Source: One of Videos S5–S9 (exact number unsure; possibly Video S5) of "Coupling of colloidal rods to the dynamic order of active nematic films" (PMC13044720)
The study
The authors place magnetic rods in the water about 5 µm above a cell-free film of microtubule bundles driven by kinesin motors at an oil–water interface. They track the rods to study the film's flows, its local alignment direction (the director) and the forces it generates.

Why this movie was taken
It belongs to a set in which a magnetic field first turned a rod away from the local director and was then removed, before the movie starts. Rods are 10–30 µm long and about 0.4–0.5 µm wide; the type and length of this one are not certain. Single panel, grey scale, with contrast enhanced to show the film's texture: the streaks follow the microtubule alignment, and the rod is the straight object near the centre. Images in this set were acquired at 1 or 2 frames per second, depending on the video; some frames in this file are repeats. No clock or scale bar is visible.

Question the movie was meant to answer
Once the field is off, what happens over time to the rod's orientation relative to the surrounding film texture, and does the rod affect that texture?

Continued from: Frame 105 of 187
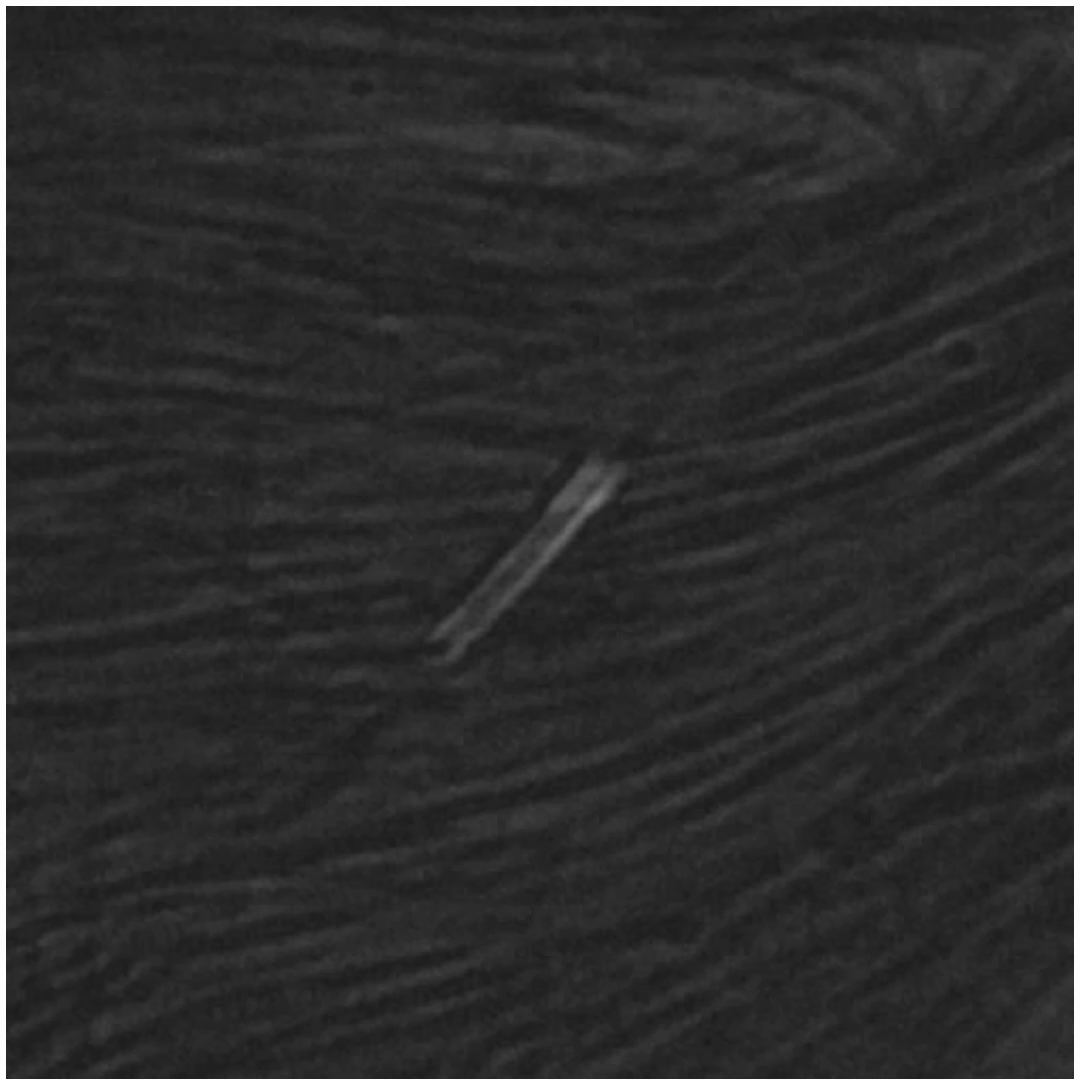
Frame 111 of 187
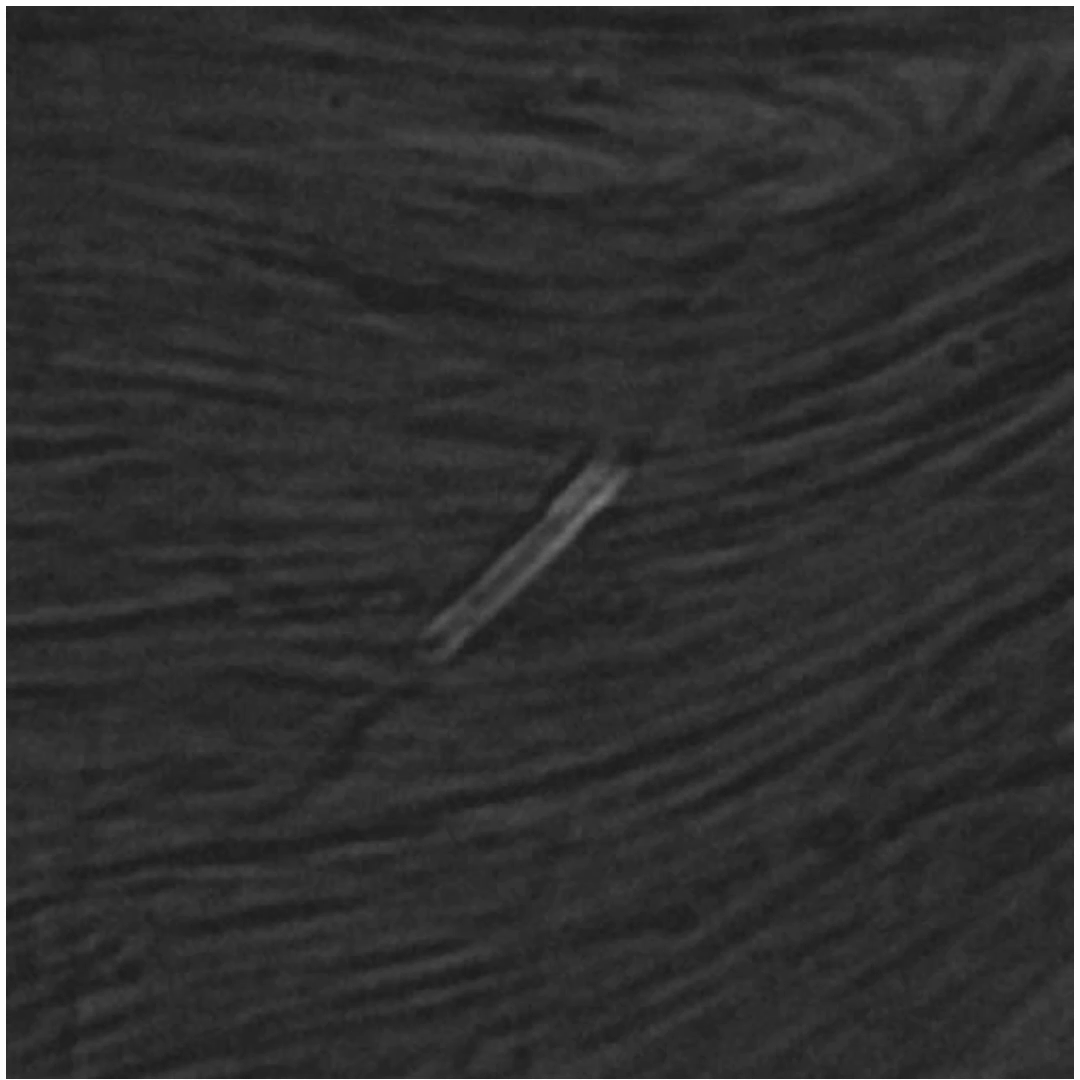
The rod keeps relaxing toward the microtubule alignment, turning about 3° around a nearly fixed centre and leaving a little over 30° to the surrounding bundles on average. Bundles on the upward-curving side almost keep their slope, so there the closing is the rod's own. Those on the flatter side flatten by another 2–3° in the same sense as the rod, so the gap on that side narrows less. The turn is too small to show whether the pace has changed, but the torque has not obviously faded. Stretching in the water the film drags along and an elastic contribution both remain possible.

The seam in the film beyond the lower tip looks much sharper, but the change comes abruptly with brighter overall contrast and a clearer distant particle, so focus or contrast probably explains it rather than a sudden rearrangement of bundles. What the sharper view does show is streaks kinking along a line that continues almost straight from the rod. That supports a local imprint on the film, although a pre-existing bend line that the rod has turned into would look similar. The distant fold persists without a clear change.

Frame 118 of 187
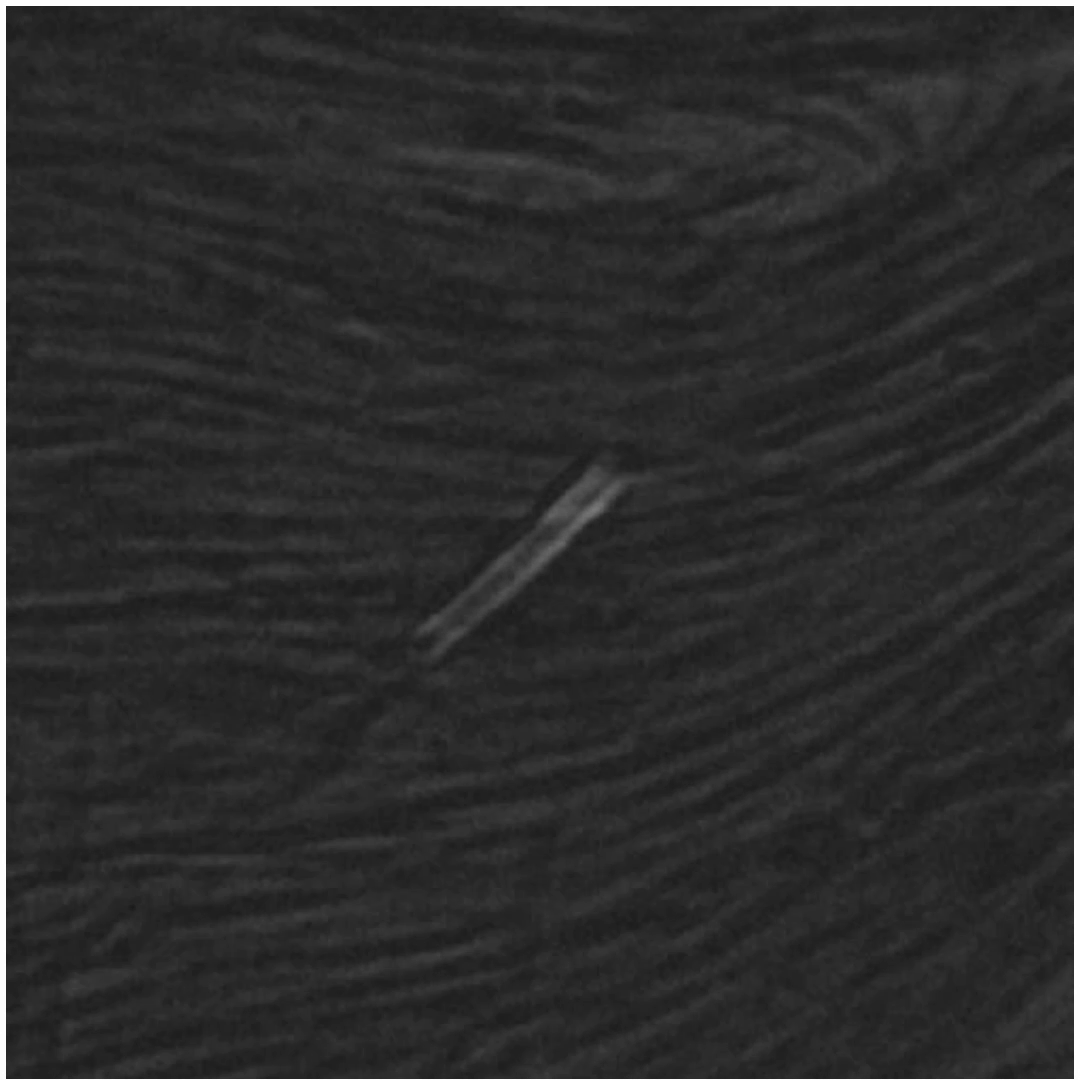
The rod turns another 2–3° around a nearly fixed centre, but it gains little on the microtubules. The surrounding bundles turn 1–2° in the same sense, and up to 2–3° far out on the flatter side, so the gap stays close to 30° and narrows by 1° or less. Film and rod are mostly rotating together here, and the step says little about the aligning torque. Above the rod on the flatter side, one small particle drifts outward roughly along the bundles, while another nearer the rod's upper end seems to move down toward it. The bundles themselves do the same: they slide outward on the flatter side and close in on the rod from above and below. That is stretching along the alignment, which would help turn the rod this way, though an elastic torque could add to it.

The seam beyond the lower tip fades and sharpens repeatedly with overall contrast, so its fainter look now does not show that the film has healed. Above the upper tip, bundles still meet in a shallow kink reaching toward the distant fold, leaving open whether the rod made this distortion or lies within a larger bend of the film.

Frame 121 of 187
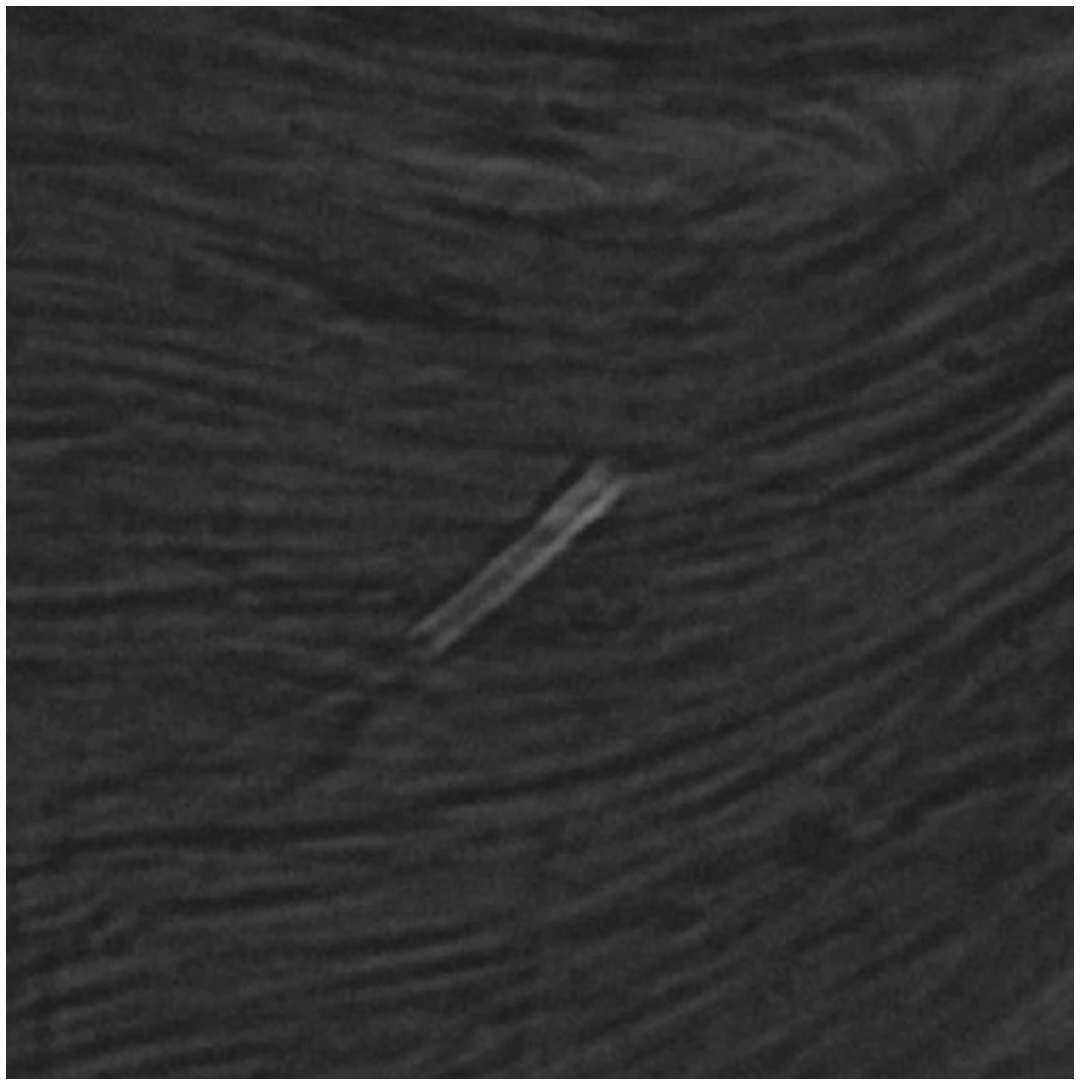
The rod turns perhaps 1° further toward the microtubule alignment in this short interval, close to the measurement limit, with its centre still fixed. Only two new images are involved, so this is no slower than its usual pace, and it cannot show whether the torque is fading as the angle, still roughly 30°, closes. The neighbouring bundles keep their slope, so the film is not visibly rotating to meet the rod.

The film beyond the lower tip now shows a darker, more broken line where streaks kink. Particles far from the rod darken at the same time, so a focus change explains this better than bundles rearranging within a few frames. In this view the far part of the line looks somewhat steeper than the rod, which has turned past it. If the film bend lags behind the turning rod, it could be an imprint left at an earlier angle, or a pre-existing bend that the rod is turning past. The distant fold persists.

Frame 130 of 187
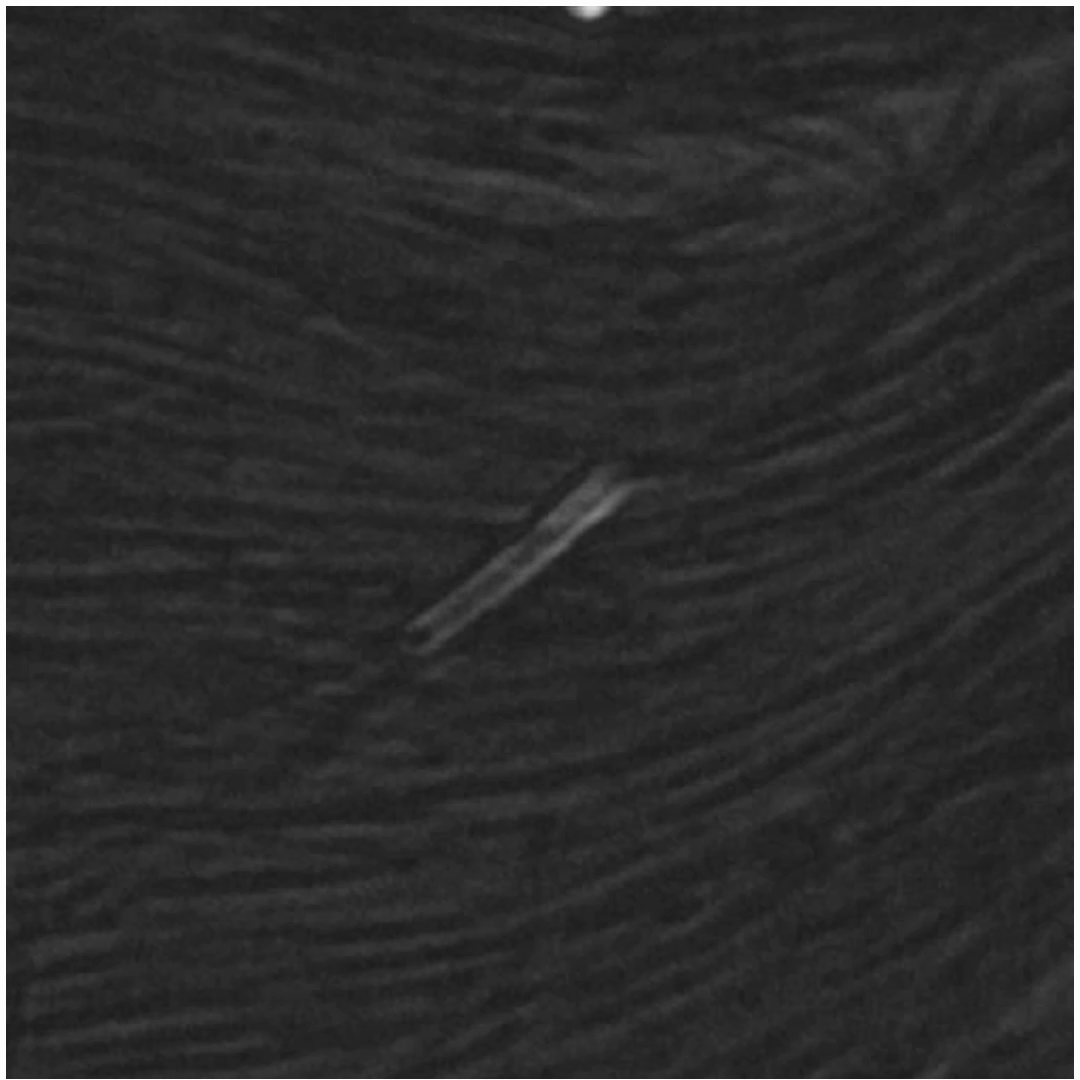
The rod continues its turn toward the microtubule alignment, about 2–3° around a nearly fixed centre, leaving a little under 30° to the neighbouring bundles. Those bundles keep their slope here, so the rod does the closing. Its pace, about half a degree per image, is similar to that of recent intervals, so the torque has not clearly faded.

A bright particle enters beyond the rod's upper end. It drifts mainly toward the flatter side and only slightly inward across the bundles, much as the film there slides outward along its length. If it shares the rod's water layer, it shows water carried along with the film, but its brightness may mean it lies at another height.

The line of kinked streaks beyond the lower tip stays with the tip while the rod turns, and its far part remains steeper than the rod. That supports a bend that lags behind the rod or was there before it, rather than one rotating rigidly with it. Its fainter look comes with lower overall contrast and does not show healing. The distant fold persists.

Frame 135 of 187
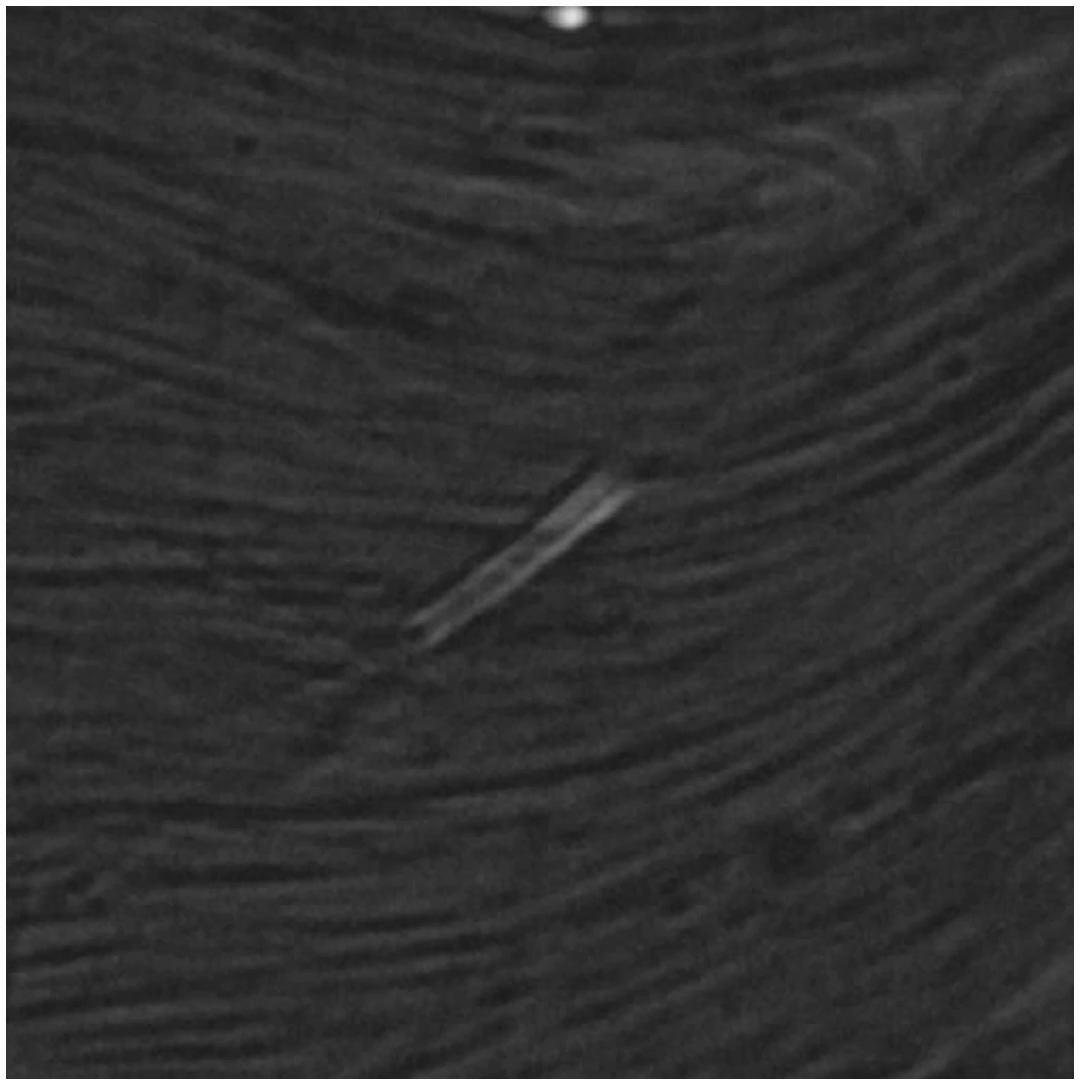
The rod keeps relaxing toward the microtubule alignment, turning roughly 2° around a nearly fixed centre and leaving about 25° to the neighbouring bundles. Those bundles nearly keep their slope, so the closing is mostly the rod's own. Its pace has not clearly dropped, although torque from a steady stretching flow should weaken as the angle falls further below 45°; too few degrees are involved here to test that.

The bright particle keeps drifting toward the flatter side, with a smaller inward component. A small dark particle nearby on the flatter side moves much the same way, while one on the upward-curving side hardly moves. Their shared drift matches the bundles, which slide outward on the flatter side and barely move on the other. Water dragged by the film probably carries both, and the contrast across the rod again fits uneven stretching, if they sample its layer.

The kinked line beyond the lower tip stays in place; its darker look comes with a general focus or contrast change, so the film shows no clear healing or new distortion.

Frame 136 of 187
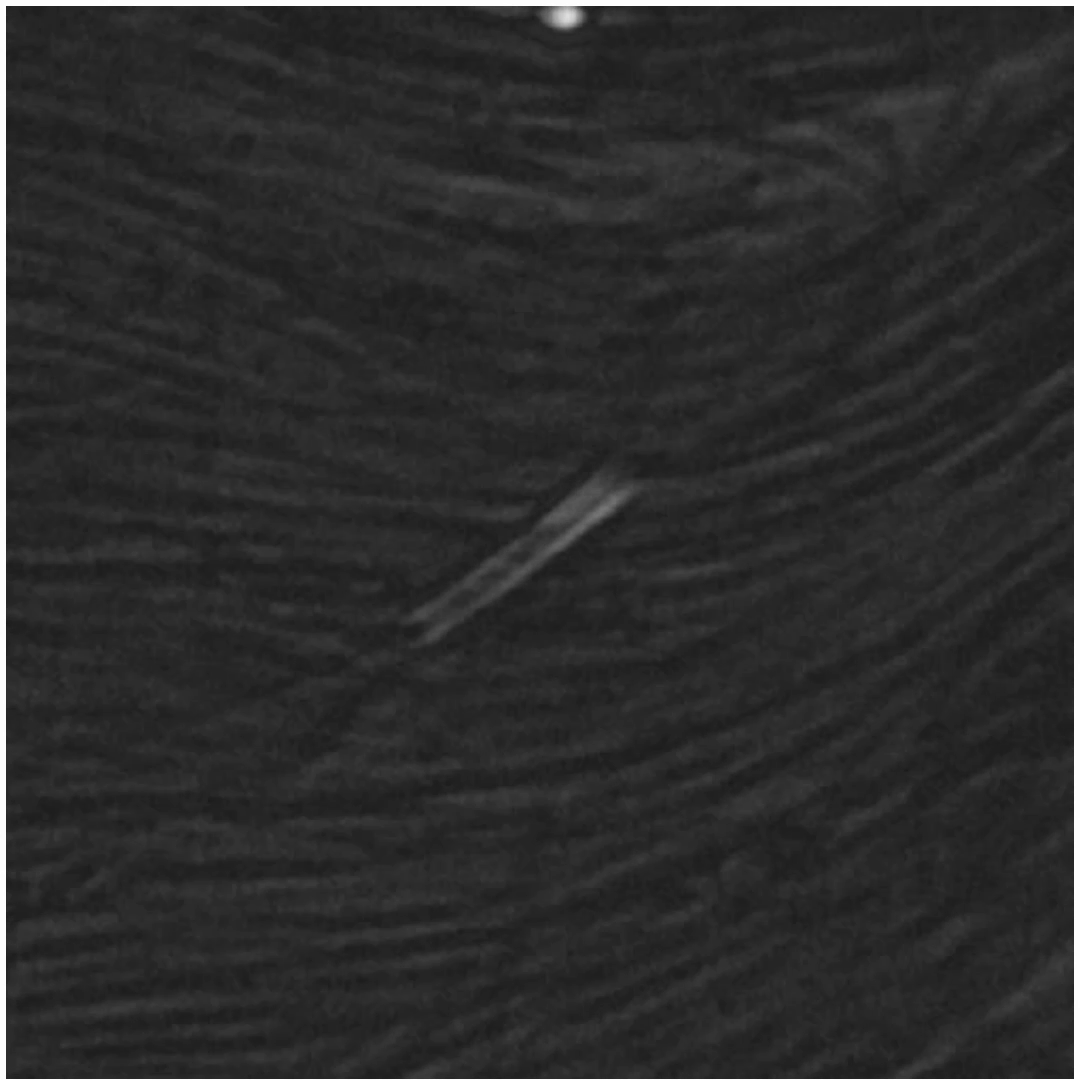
The rod does not measurably turn in this single new image: any step toward the microtubule alignment is a few tenths of a degree, within its image-to-image scatter. About 25° still separates it from the neighbouring bundles. One image says nothing about whether the torque has changed. The bright particle edges very slightly further toward the flatter side, so its water probably keeps moving with the film, although its height is unknown.

The film shows no resolvable rearrangement. Its streaks lose contrast everywhere, and a distant particle on the upward-curving side switches from dark to pale, which points to a focus change rather than bundles moving or thinning. The kinked line beyond the rod's lower tip is fainter for the same reason but stays in place, still steeper than the rod, leaving both a lagging imprint and a pre-existing bend possible.

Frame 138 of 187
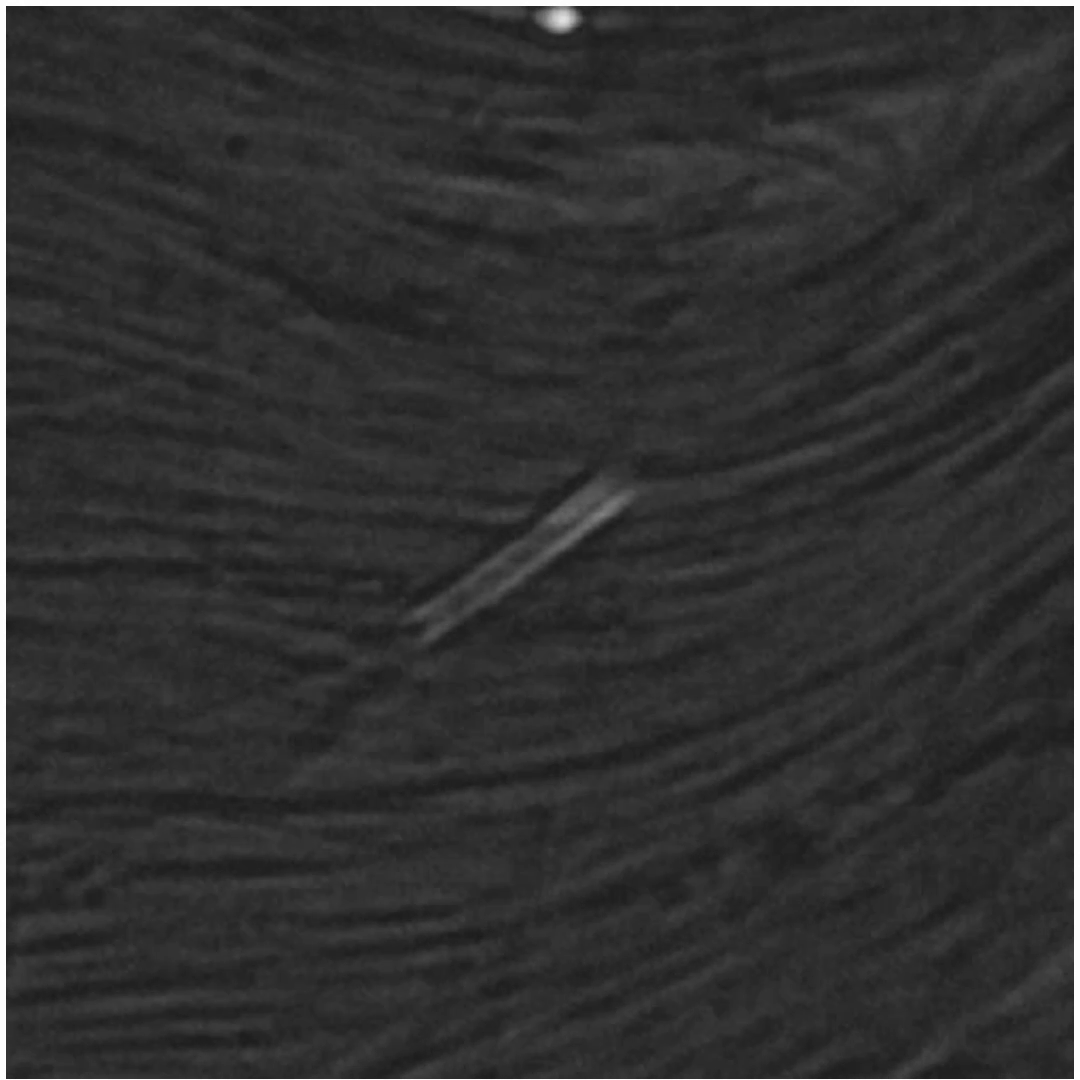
The rod takes one more small step toward the microtubule alignment, about 1° around a fixed centre, with 20–27° left to the neighbouring bundles, least on the upward-curving side. Only one newly acquired image separates these frames, since the intermediate one repeats the earlier view, so the whole turn probably took a second or less. The repeats fall in a nearly regular rhythm, about two new images in every three frames, so pace over longer intervals can be trusted while single steps like this one cannot. The bright particle barely advances, too little to judge its direction in one image.

The bundles keep their slopes and do not visibly yield to the rod. Their streaks and a distant particle darken together, so focus rather than rearrangement sharpens the view. Streaks on the flatter side still dip toward the line beyond the lower tip, which stays steeper than the rod. This bend has outlasted much of the rod's turn, so if the rod made it, the film is relaxing more slowly than the rod rotates.

